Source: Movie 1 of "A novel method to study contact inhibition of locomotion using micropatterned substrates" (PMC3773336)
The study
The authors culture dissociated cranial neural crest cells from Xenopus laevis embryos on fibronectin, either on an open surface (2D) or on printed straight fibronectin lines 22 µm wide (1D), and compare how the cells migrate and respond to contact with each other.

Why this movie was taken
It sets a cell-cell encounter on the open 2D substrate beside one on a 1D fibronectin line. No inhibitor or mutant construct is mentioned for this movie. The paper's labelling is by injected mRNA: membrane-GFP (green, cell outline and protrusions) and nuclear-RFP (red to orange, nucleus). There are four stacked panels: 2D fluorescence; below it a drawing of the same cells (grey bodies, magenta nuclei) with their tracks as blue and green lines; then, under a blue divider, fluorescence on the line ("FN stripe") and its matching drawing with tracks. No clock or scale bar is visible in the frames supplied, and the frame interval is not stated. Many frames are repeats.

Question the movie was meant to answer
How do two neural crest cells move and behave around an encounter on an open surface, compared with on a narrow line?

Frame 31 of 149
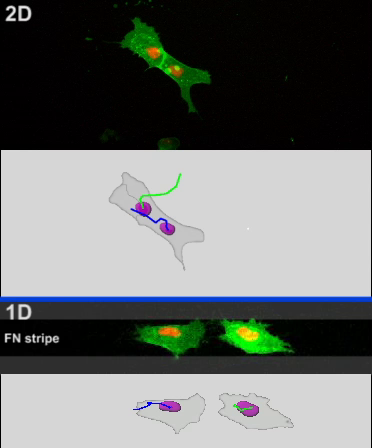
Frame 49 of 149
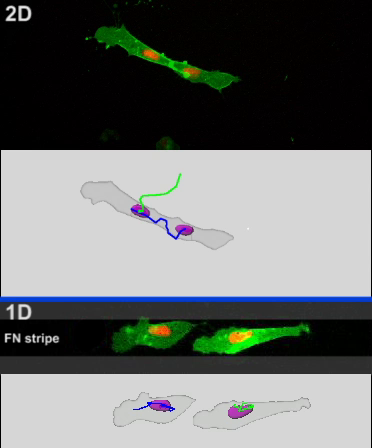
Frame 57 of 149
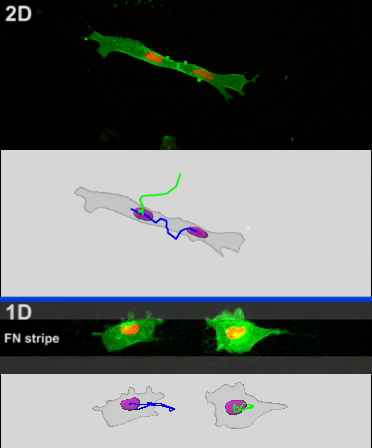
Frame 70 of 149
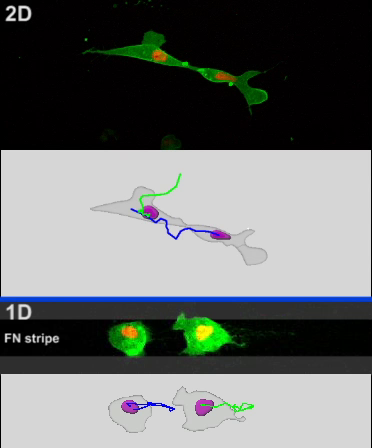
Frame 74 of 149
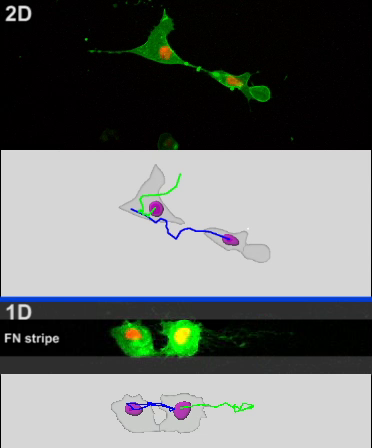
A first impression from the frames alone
Line cells turn, stall and sprint in step with territory they have already covered, as if reading a self-laid footprint. Frames: the left nucleus moves toward its neighbour, turns back by about frame 40-49 without resolved contact, returns to roughly its starting place by frame 57, and stays near there until about frame 126. The right cell leaves fine threads on the stripe (frames 57-80). After the collision it runs back along that stretch, fastest at about frames 113-121, and its nucleus slows (frames 126-139) near the outer limit of its old processes and threads. Other work: some epithelial cells confined to lines leave long-lived footprints and reverse at their edges. Inference: membrane residue or remodelled fibronectin could set turning points here, which would explain reversals before contact and the late speed burst better than contact inhibition alone. The right cell's slowing is partly uncertain because its front leaves the view.

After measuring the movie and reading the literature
Line cells pass the edge of trodden ground
Two embryonic cells on a narrow track do turn, stall and sprint, but both eventually go beyond the ground they were seen to cover, so the movie gives no good sign that they read their own trail; known run-and-tumble motion and repulsion after collision fit better, though a weak trail effect cannot be excluded.

The test that would decide this, solitary neural crest cells on fresh and pre-walked lines, cannot be run: neither movie shows a solitary line cell, and paths before filming are unknown. What follows concerns one pair of cells, with three more tracks from Movie 2.

The movements are real. Among 35 distinct images, the left nucleus moves about 40 px towards its neighbour, turns at frame 36, is back by frame 57 and lingers to about frame 126. The right cell comes in, collides, and runs back, fastest over frames 113-121.

The link to trodden ground is weak. A footprint should turn cells at the edge of what they have covered. Both cells (2 of 2) finally go beyond it. The right cell's earlier reach was x=312; its front passes that at frame 117 and reaches 344 by frame 121, in its fastest step. By its slowest steps most of its body lies beyond, and it moves on. Across five tracks in two movies, 7 of 42 moves at the edge of visited ground reversed, against 6 of 42 inside it. Neither line cell is on average faster on old ground.

Some measurements favour the first reader. The right nucleus does slow on reaching 318, close to the old limit of 312-320. The left cell stops near its starting edge, overshoots once, withdraws, and only then crosses. One repelled cell in Movie 2 turns back after overshooting, while its partner runs on past its own limit. Half of the sprint lies on old ground. A toy simulation suggests a strong edge effect would have shown, but a weak one could be missed.

The threads are genuine, but nothing above background lies ahead of the right cell by frames 91-100, before its front gets there. Blank patches at frame 87, from masking or compression, make this tentative.

The simpler account is known biology. Single neural crest cells on lines alternate runs and tumbles, and colliding cells slow and then speed up (Figs 2g, 3h). With an interval inferred from Fig. 3c, the sprint is about 2.9 um/min, near the plotted peak. The early turn-back may involve touch, since processes fill the gap and the cells nearly abut. The delay of the sprint after separation is not explained by contact alone; it coincides with rear retraction, so trailing-edge release is plausible but untested.

Edge reversal is established in epithelial lines. This movie does not show it in neural crest cells, nor formally exclude it.

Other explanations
1. Self-laid footprint sets turning points and speed (the finding): about 8%. For: left cell halts near its starting edge and withdraws once after overshooting; right nucleus slows near 312-320; two front stops at 306-312; Movie 2 left repelled cell turns after overshooting. Against: 2 of 2 line cells and the Movie 2 right repelled cell cross without turning back in view; no excess of edge reversals; average speed not higher on old ground (left 4.1 px/step, n=23, vs 7.8 when entering new ground, n=11; right 8.2, n=21, vs 11.3, n=12; steps not independent). Paths before filming, and ground covered by the partner, are unknown.
2. Membrane residue guides the return: about 4%. The thread tip at x=293-294 stays to f83; at f91-100 nothing above background lies ahead of the cell, whose front is still at 234-250. So threads seem lost before the cell returns. Limited by the f87 blanking, compression and sensitivity; invisible protein residue is untested.
3. Filopodial contact causes the f36-57 turn-back: about 35% for that turn; compatible with the main explanation.
4. Release of the trailing edge or bridge contributes to bursts: about 40%; compatible. Tension across neural crest contacts is established; not measured here.
5. Tracking or repeated-frame artefact: <3%.

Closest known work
Nearest to the claim: PMC8257581 (opened): MDCK, Caco2 and, more weakly, RPE1 cells on fibronectin lines reverse at the edge of visited ground, overshooting a little each time; speed roughly uniform inside. Same kind of substrate; different cells, isolated, followed for days. What would be new here is only the cell type, and it is not shown. Nearest to the movements: PMC3773336 (opened), same movie, run/tumble and post-collision speed rise. PMC5988567 (opened): tension across colliding neural crest cells drives separation. PMC4552721 (opened): protrusion repolarization separates neural crest cells. PMC10198726 (opened): neural crest cells remodel fibronectin for followers, chick and model; not self-memory on lines. PMC7153896 (search result only): reversals at physical ends of microlanes. My searches found no test of footprint memory in neural crest cells; the searches were limited.

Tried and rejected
Edge-versus-interior reversal by body edge (four settings) and by nucleus in 5 tracks: no excess at edges. One setting gave p=0.04 in the opposite direction; not claimed, since four settings were tried and steps are not independent. Speed on old versus new ground: no gain on old ground, but several large steps do lie there. Thread persistence: apparently lost before the return, limited by blanked patches. An earlier claim that the Movie 2 cell's last step was its fastest is withdrawn: it is only the fastest outgoing one. An earlier claim that the left cell crossed its edge without a pause is withdrawn: it overshot, withdrew, then crossed.

